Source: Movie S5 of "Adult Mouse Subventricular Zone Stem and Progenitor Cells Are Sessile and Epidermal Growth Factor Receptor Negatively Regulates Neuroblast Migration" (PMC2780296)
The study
The authors use two-photon time-lapse imaging of acute brain slices from 1–2 month old mice, followed by immunostaining of the same slices, to ask which cell types of the adult subventricular zone and rostral migratory stream (RMS) move, and whether epidermal growth factor receptor (EGFr) is related to how they move.

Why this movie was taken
It is the 3D tracing of another movie (Movie S4), a sagittal slice through the RMS of a nestin-GFP mouse, with no drug treatment described. GFP (shown in grey/white) labels a relatively small number of cells, so individuals can be followed. Single panel, 3D view with x, y, z axes and a grid; 1 unit = 42.9 µm. Stacks of 51 optical sections 1 µm apart were taken every 3 min; the clock is hr:min, 00:03 to 01:42. Blue and red lines are the tracked paths of two chosen cells. Staining after filming classed the blue-track cell as EGFr-negative and the red-track cell as EGFr-low.

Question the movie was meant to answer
What paths do the two tracked cells take through the tissue, and how do their movements compare?

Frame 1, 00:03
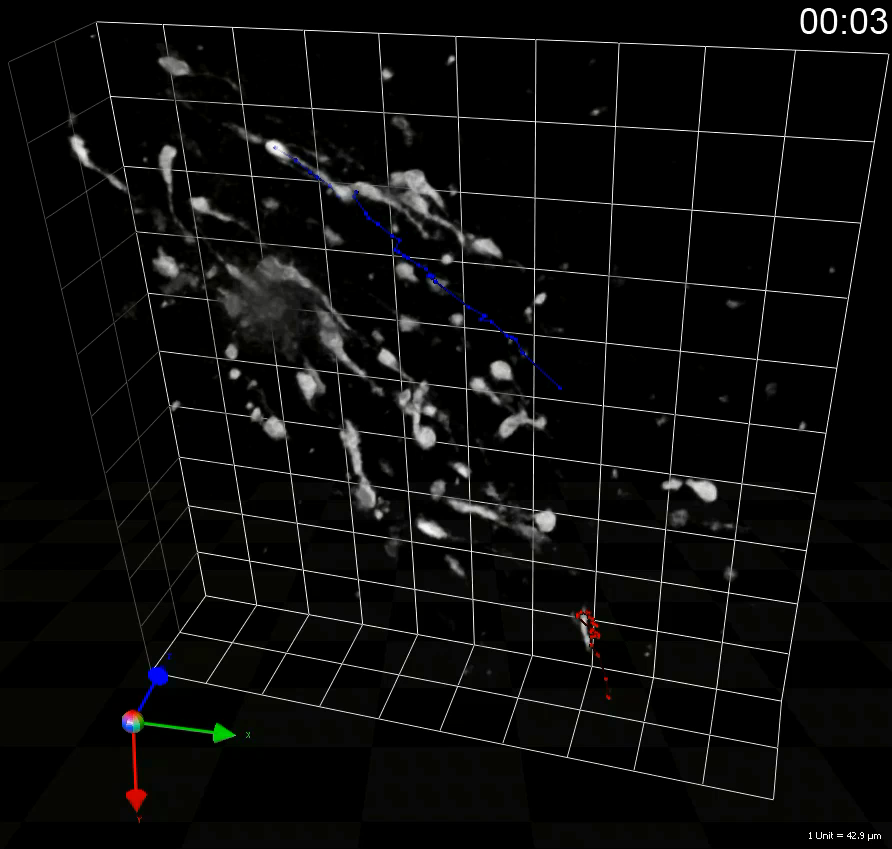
The rostral migratory stream carries newborn neuroblasts from the adult subventricular zone to the olfactory bulb. From other work, these cells slide along one another in chains within astrocyte sheaths, each extending a leading process and then pulling its nucleus forward in jumps. In sorted subventricular-zone cells, transit-amplifying progenitors and immature neuroblasts carry EGFr while migrating neuroblasts have lost it (PMC11584179), so comparing an EGFr-negative with an EGFr-low cell asks whether receptor status goes with a different way of moving.

Nestin-GFP marks a sparse subset here, leaving the intervening, presumably dense tissue unseen. Many labelled cells have an elongated soma and one or two processes, the shape of migrating neuroblasts, and many align along a shared diagonal that probably follows the stream. Others are rounded or branched, and a large, diffuse, fibrous mass could be a glial cell or a cell cluster.

The EGFr-negative cell begins as a bright soma with a long leading process, at one end of its track. The tracks already show the whole recording: its path runs about 200 µm along that diagonal, with short kinks and clustered points that suggest pauses. The EGFr-low cell's soma is almost unseen, a very faint body at the far tip of its track's tail; the thin bright strand among the crowded points is probably its leading process. Lengths follow the movie's grid; the field size stated for the source recording (284 × 295 µm) would make them all about 30% shorter.

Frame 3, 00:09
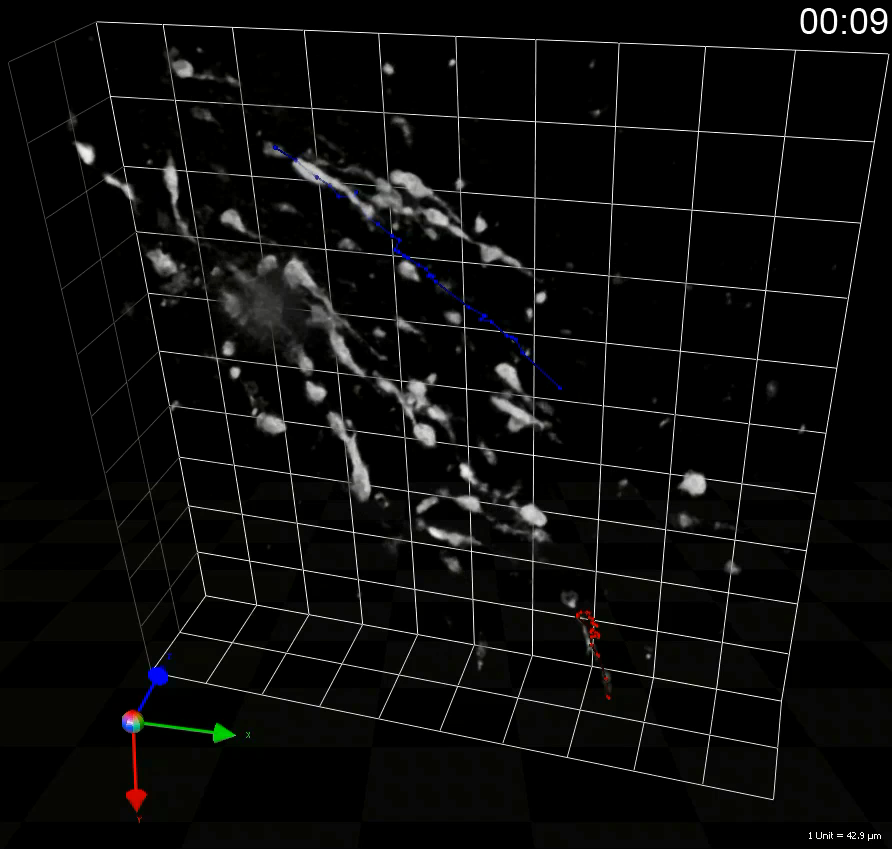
The EGFr-negative cell is migrating quickly. Its soma has moved roughly 20 µm in 6 min along the first part of its track, behind a process already reaching down the same diagonal. The soma stretched into a long spindle as it advanced, consistent with the leading-process, nucleus-following migration described for neuroblasts. This looks like a fast burst, since its whole track averages about 2 µm/min.

Neighbours in the upper group travel the same way, and one near the front now carries a longer leading process. Some lower cells, including the rounded cell near the far side, shift back toward the group, so traffic is not all one-way.

At the diffuse mass, a distinct soma with a process now stands out at the margin, suggesting that migrating cells lie on or beside it.

The EGFr-low cell is also under way, in another direction. Its faint soma edges along the track's tail, roughly 10 µm so far, while the thin strand ahead grows back to meet it in view and ends in a small swelling. Strand and soma together read as one cell with a long leading process and growth cone, its soma probably still near the edge of the imaged depth and therefore dim.

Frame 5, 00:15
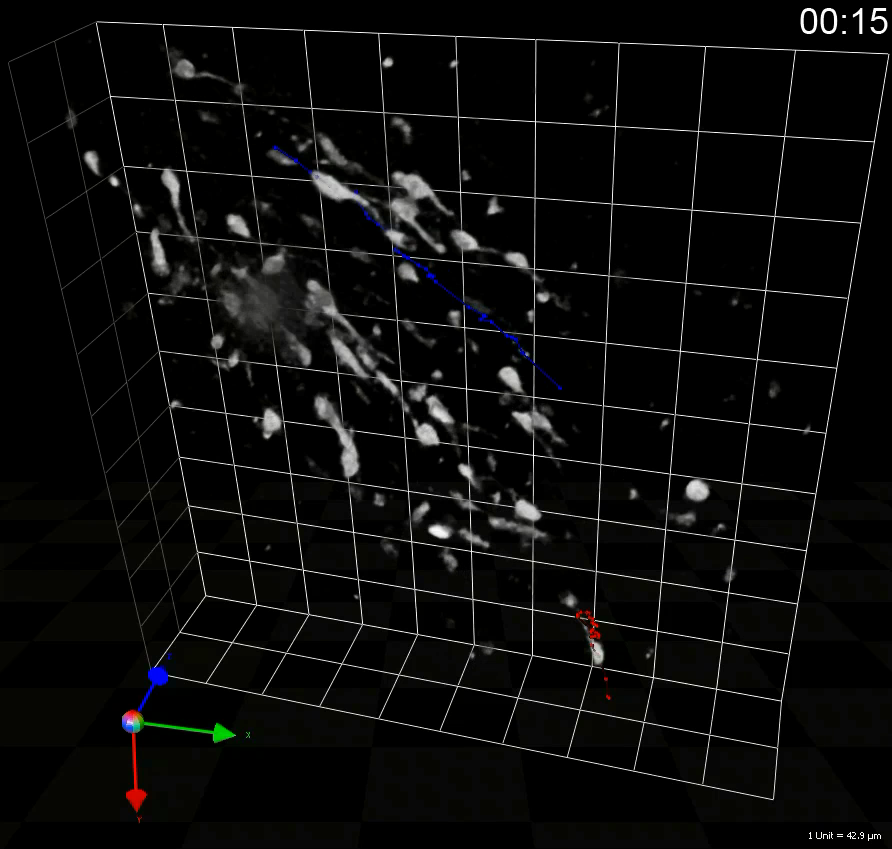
The EGFr-negative cell keeps moving, at about 7 µm per 3 min, while it pulls itself together: its rear and nucleus-bearing soma catch up with the front, so the long spindle becomes a shorter, thicker body with a tapering leading process. It covers about 14 µm in all. Shortening while advancing fits the extension–nucleokinesis cycle, probably driven by actomyosin and microtubules, neither of which is visible here.

Several upper neighbours advance farther, one somal body sliding into the space its process occupied, while another lengthens its process. A soma leaves the diffuse mass's margin along the diagonal as the mass stays put. A club-shaped cell below moves the opposite way, strengthening the case for two-way traffic.

The EGFr-low cell performs a clear step of the same kind. Between 00:09 and 00:12 its soma jumps about 20 µm along the line of its thin process and brightens into a distinct club shape, then pauses with the process still reaching ahead to a swollen tip. In speed and sequence, this jump matches nucleokinesis in the stream cells, so an EGFr-low cell can move fast; what differs is its heading, across and against the main flow.

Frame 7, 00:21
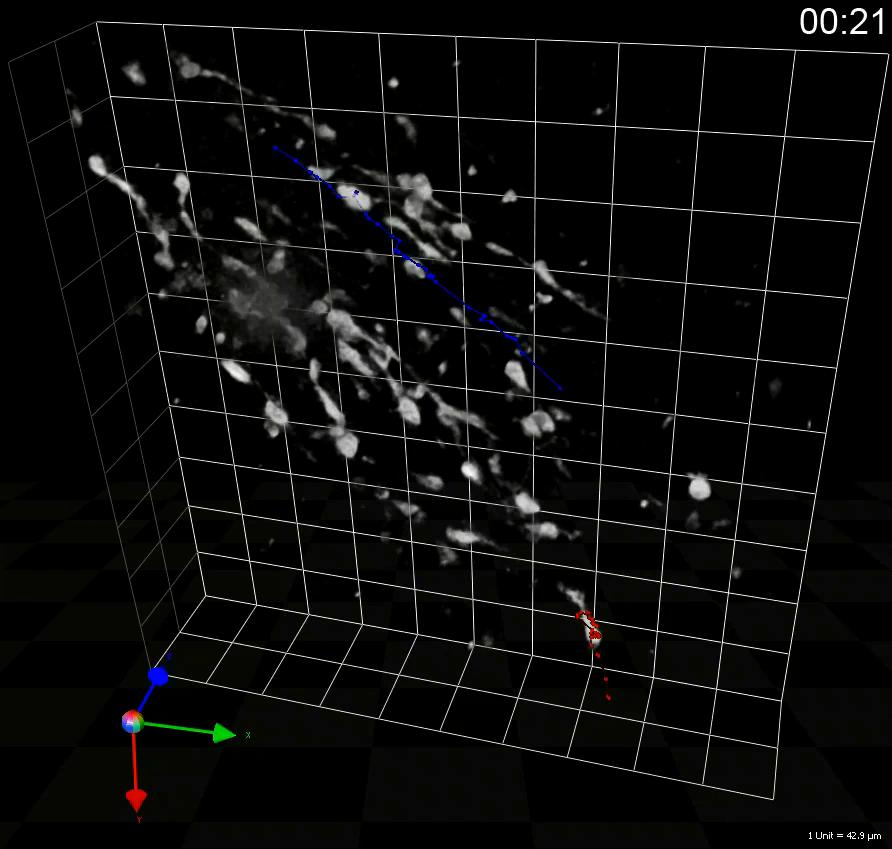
The EGFr-negative cell advances only about 10–12 µm in 6 min, and its shape shows where it is in its step. It first stretches a long process down its path, then ends as a compact oval with no obvious leading process. The process was probably shortened or became too faint to see, and part of it may have belonged to a neighbour. The rounding coincides with a kink in the track, perhaps a pause to re-probe before the next step.

A smaller spindle follows along the same path, gaining on it by roughly 20 µm, as expected if cells share a chain route. The soma leaving the diffuse mass moves a similar distance along the diagonal, its leading process apparently forked, while the mass stays put. A front neighbour also advances with its process extended.

The EGFr-low cell did not stay paused: it creeps about 12 µm into the crowded points, behind a thin process, against the main flow. For now, the two tracked cells cover similar ground, so their difference lies in direction, not speed.

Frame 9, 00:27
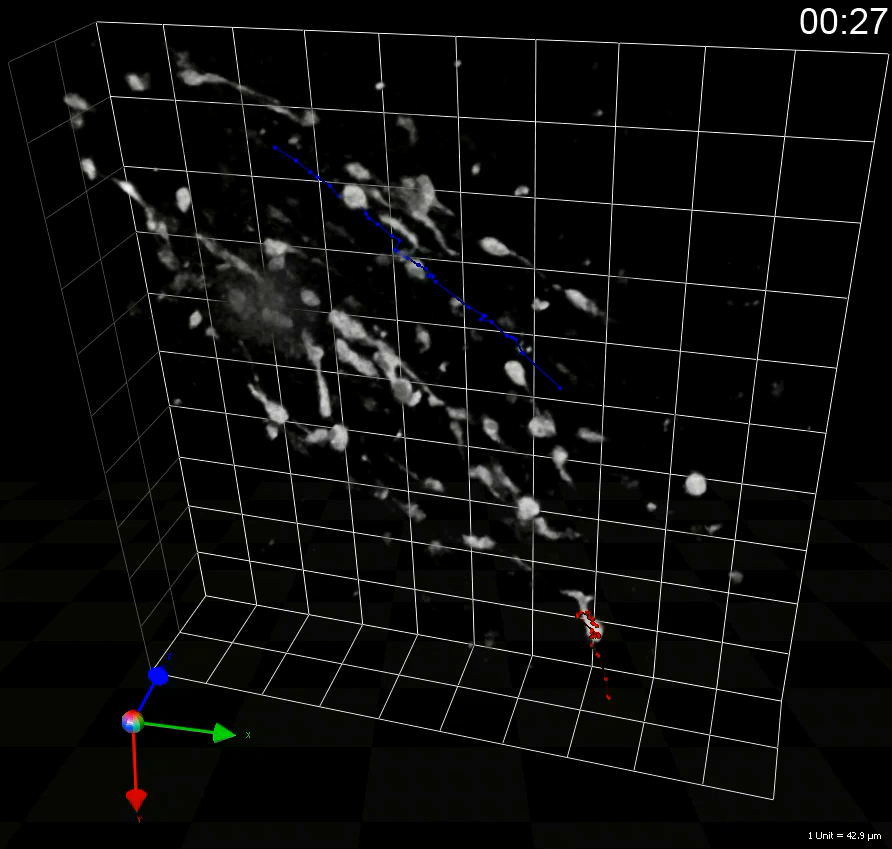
The EGFr-negative cell has entered a true pause. Its soma hardly moves in 6 min and rounds up further, still without a clear leading process, so it probably lacks the front extension that would draw its nucleus onward. The route itself is not blocked: the smaller follower advances roughly 20 µm and draws level beside it, which suggests the pause is set by the individual cell's own cycle.

Two front neighbours show the opposite phase. One first sends a process ahead, then its soma arrives where that process had been; the other's soma slides about 25 µm along its long process, leaving a shorter one. This fits nucleokinesis. Below, a soma separates from a two-lobed pair and heads along the stream, probably two touching cells parting, since no division figure is visible.

The EGFr-low cell's soma also stays put, but the tip of its process bends and broadens into a small fork, probably sampling new directions. At this moment, then, the two cells differ less in displacement than in what their leading edges are doing.

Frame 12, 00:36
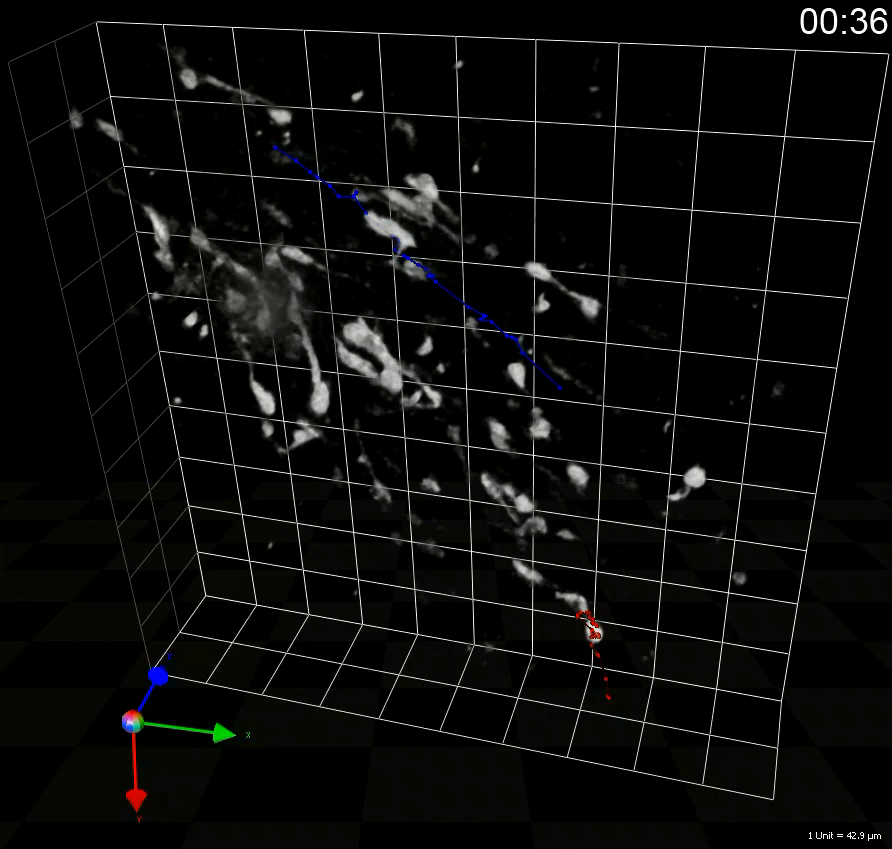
The EGFr-negative cell has ended its pause. Its rounded soma stretches out and moves about 20 µm along the track, close to half of it in the first 3 min and the rest in smaller advances, uncovering a tight knot of track points where it had waited. It now lies against the spindle just ahead, so some of its apparent length may be that neighbour. The quick restart fits a pause within the cell's own migration cycle.

The EGFr-low cell's soma stays put, while its process loses the broad fork and bends toward the main group. A stream cell travels roughly 30 µm toward that process, showing that nearby tissue is passable. The difference is now plain: one cell converts extension into somal movement, the other keeps probing.

Below the diffuse mass, two club-shaped cells aim processes at it, and one soma follows by about 25–30 µm, supporting two-way traffic. The isolated round cell grows a short process, so it was probably resting rather than immobile.

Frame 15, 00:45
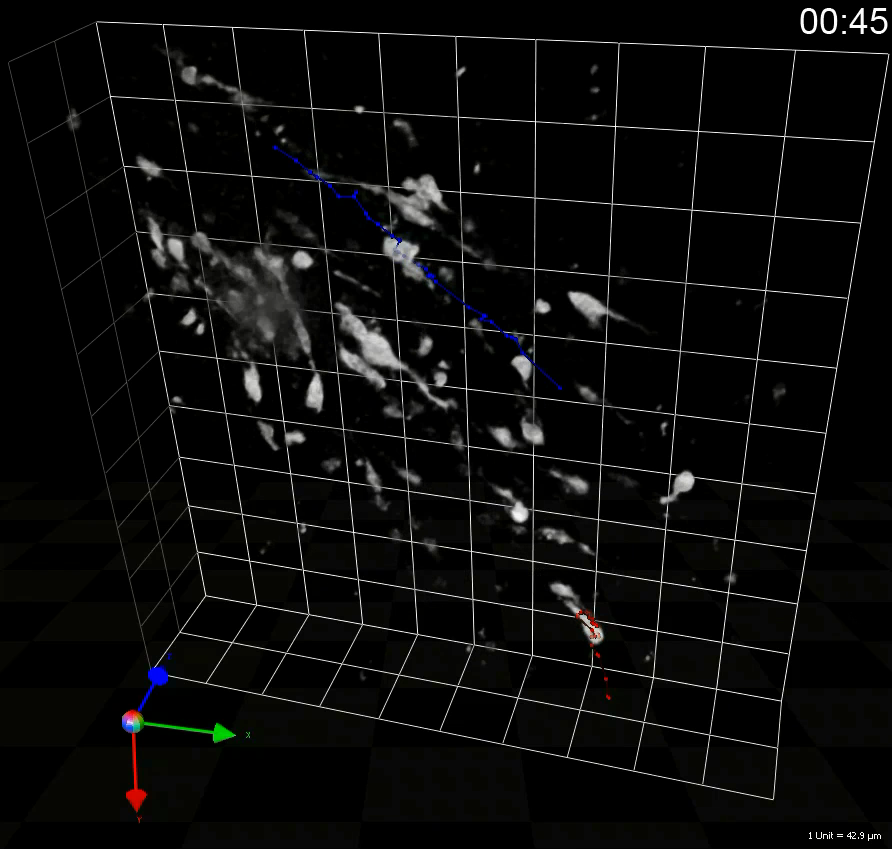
The EGFr-negative cell has moved from jump to consolidation: after one more advance by 00:39, its stretched body shortens into a compact, lobed soma that creeps, gaining about 15 µm in all. A tapered strand lies ahead of it, either its leading process or the neighbouring spindle, and it now reaches a round cell that has kept its place beside the route since the start. Another cell, travelling along the upper margin of the diffuse mass, also rounds up and nearly stops after losing its long process, so pausing in rounded form is not peculiar to the tracked cell.

Two encounters show how closely labelled cells pass. In the front pair, the rear soma advances roughly 30 µm along its process until it lies against the soma ahead. Beside the mass, the cell that left it earlier meets a club-shaped cell coming upstream: their two somata and processes first outline a ring, then fuse visually into one elongated body, with a process running downstream. Overlap of two cells explains this better than one nucleus jumping.

The EGFr-low soma still stays put. A stream cell advances about 25 µm until it lies next to its process, so contact could influence its probing. The isolated round cell briefly loses its process, regrows it, then creeps 5–10 µm that way.

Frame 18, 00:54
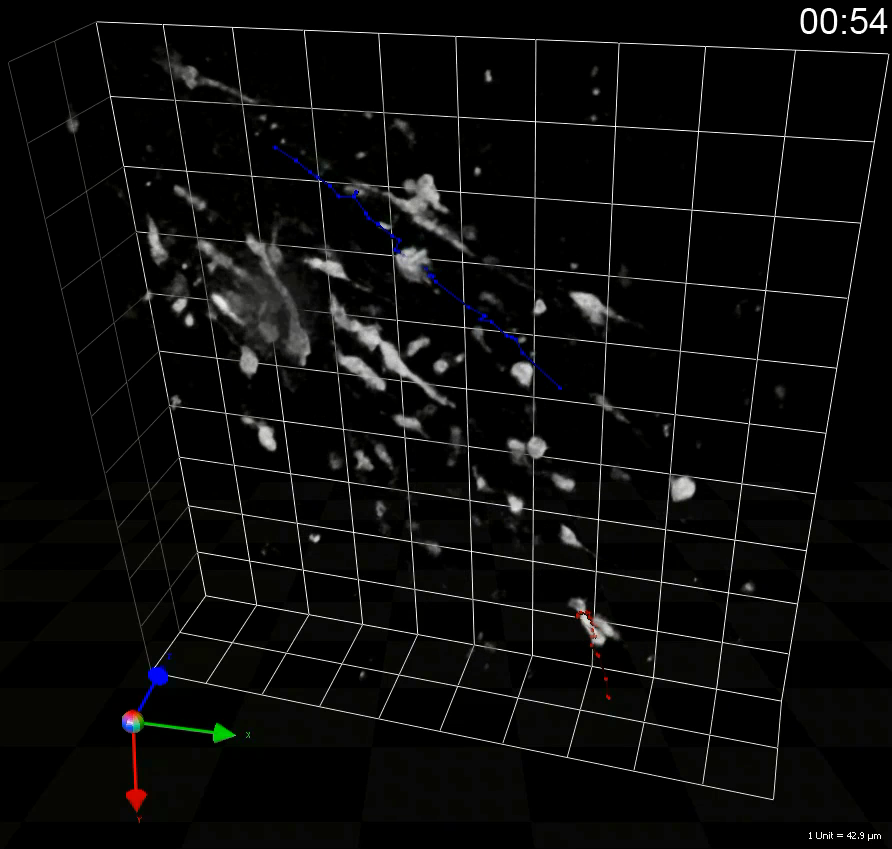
The EGFr-negative cell remains in its slow phase. Its soma creeps only about 5–10 µm in 9 min. Part of its lobed outline is the stationary round cell it is passing, so the short irregular projections cannot all be assigned to it. Movement elsewhere continues: a spindle beside the diffuse mass travels about 40 µm along the stream, and the cell that had rounded up at the mass's margin re-elongates, regrows a process and begins to advance.

Against the stream, one club-shaped soma follows its long process about 25–30 µm up onto the mass's margin, fastest after 00:48, while its neighbour follows by about 12 µm. This is somal translocation, so reversed cells appear to use the same machinery.

The two cells that met beside the mass come apart as separate somata. The one now downstream carries a long downstream process and the one now upstream has a process pointing upstream, so they have probably slid past each other in opposite directions. The front pair stays side by side as two bodies and barely advances.

The EGFr-low soma makes no net progress. A stream cell slides past beside its process; overlap in this view gives a forked outline that need not be branching. The isolated round cell withdraws its process and stays put.

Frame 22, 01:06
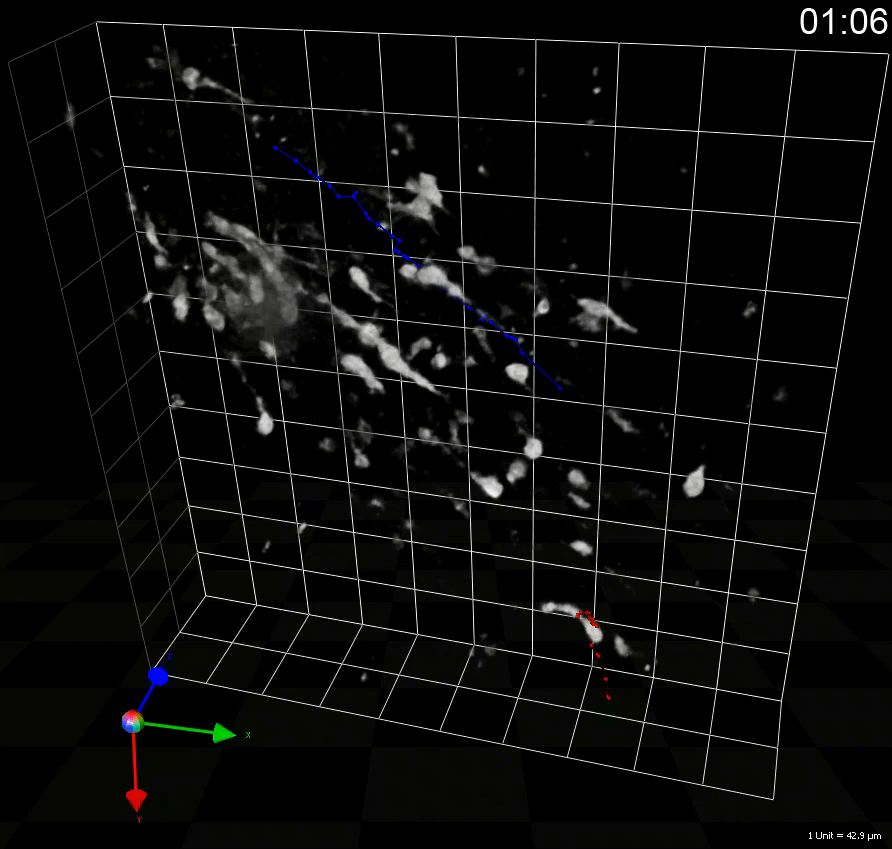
The EGFr-negative cell leaves its slow phase and prepares another step. Its compact soma lengthens through a two-lobed form, then a tapered leading process reaches roughly 20–30 µm down the track; the main body has so far advanced only about 10–15 µm. The round lobe behind it is the stationary cell it has just cleared, not its own trailing end. The cell that had rounded up beside the diffuse mass shows the same cycle, moving about 18 µm behind a regrown process.

The EGFr-low soma still holds its place, but between 00:57 and 01:00 its process lengthens into a long arm with a swollen tip, bent sharply toward the main group, which then persists. It runs unbroken from the soma, so it is this cell's own exploratory extension. The stream cell passes it and separates, so any contact was temporary.

Reversed traffic continues: one club-shaped soma appears to move about 30 µm along the mass, mostly after 01:00, while its neighbour sends out a long, thin process. Of the two cells that crossed beside the mass, the upstream one rounds up by 01:00 and stretches a thin process toward the mass, while the other keeps its downstream process, which fits their opposite headings.

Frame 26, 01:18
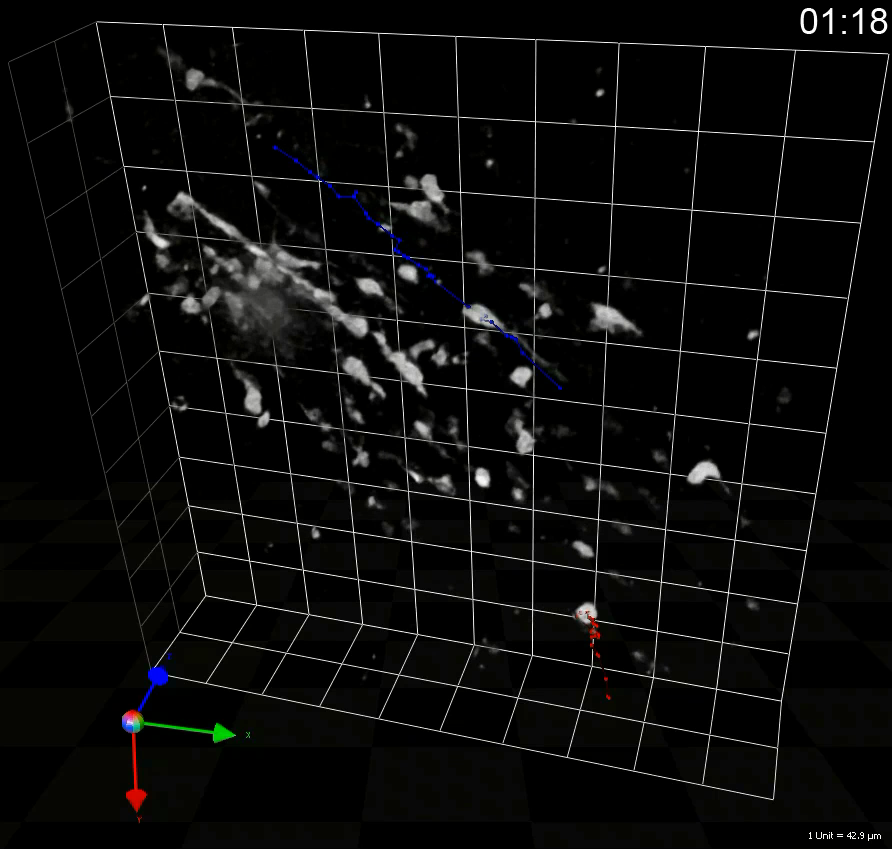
The EGFr-negative cell completes the step it was preparing. Until 01:12 its soma barely moves while the leading process lengthens and swells ahead of it; by 01:15 the cell body has jumped about 20–25 µm into that space, then glides on. It covers roughly 35 µm in all, with a long, faint process again reaching down the track, about 55–60 µm beyond the soma. The delay followed by a fast jump is nucleokinesis, probably actomyosin pushing or pulling the nucleus into the swelling. The stationary round cell stays behind at its place.

The EGFr-low cell finally converts probing into movement, but only slightly: its soma slides about 10–15 µm to the bend of its process by 01:12, while the process shortens until the cell is round. Extension here ends mainly in retraction.

Against the stream, the club-shaped cell below the mass follows its process by about 20 µm, and the rounded cell that crossed a neighbour beside the mass now advances toward the mass behind its own process. The isolated round cell becomes curved without travelling far and sends out a thin process with a faint swelling at its tip.

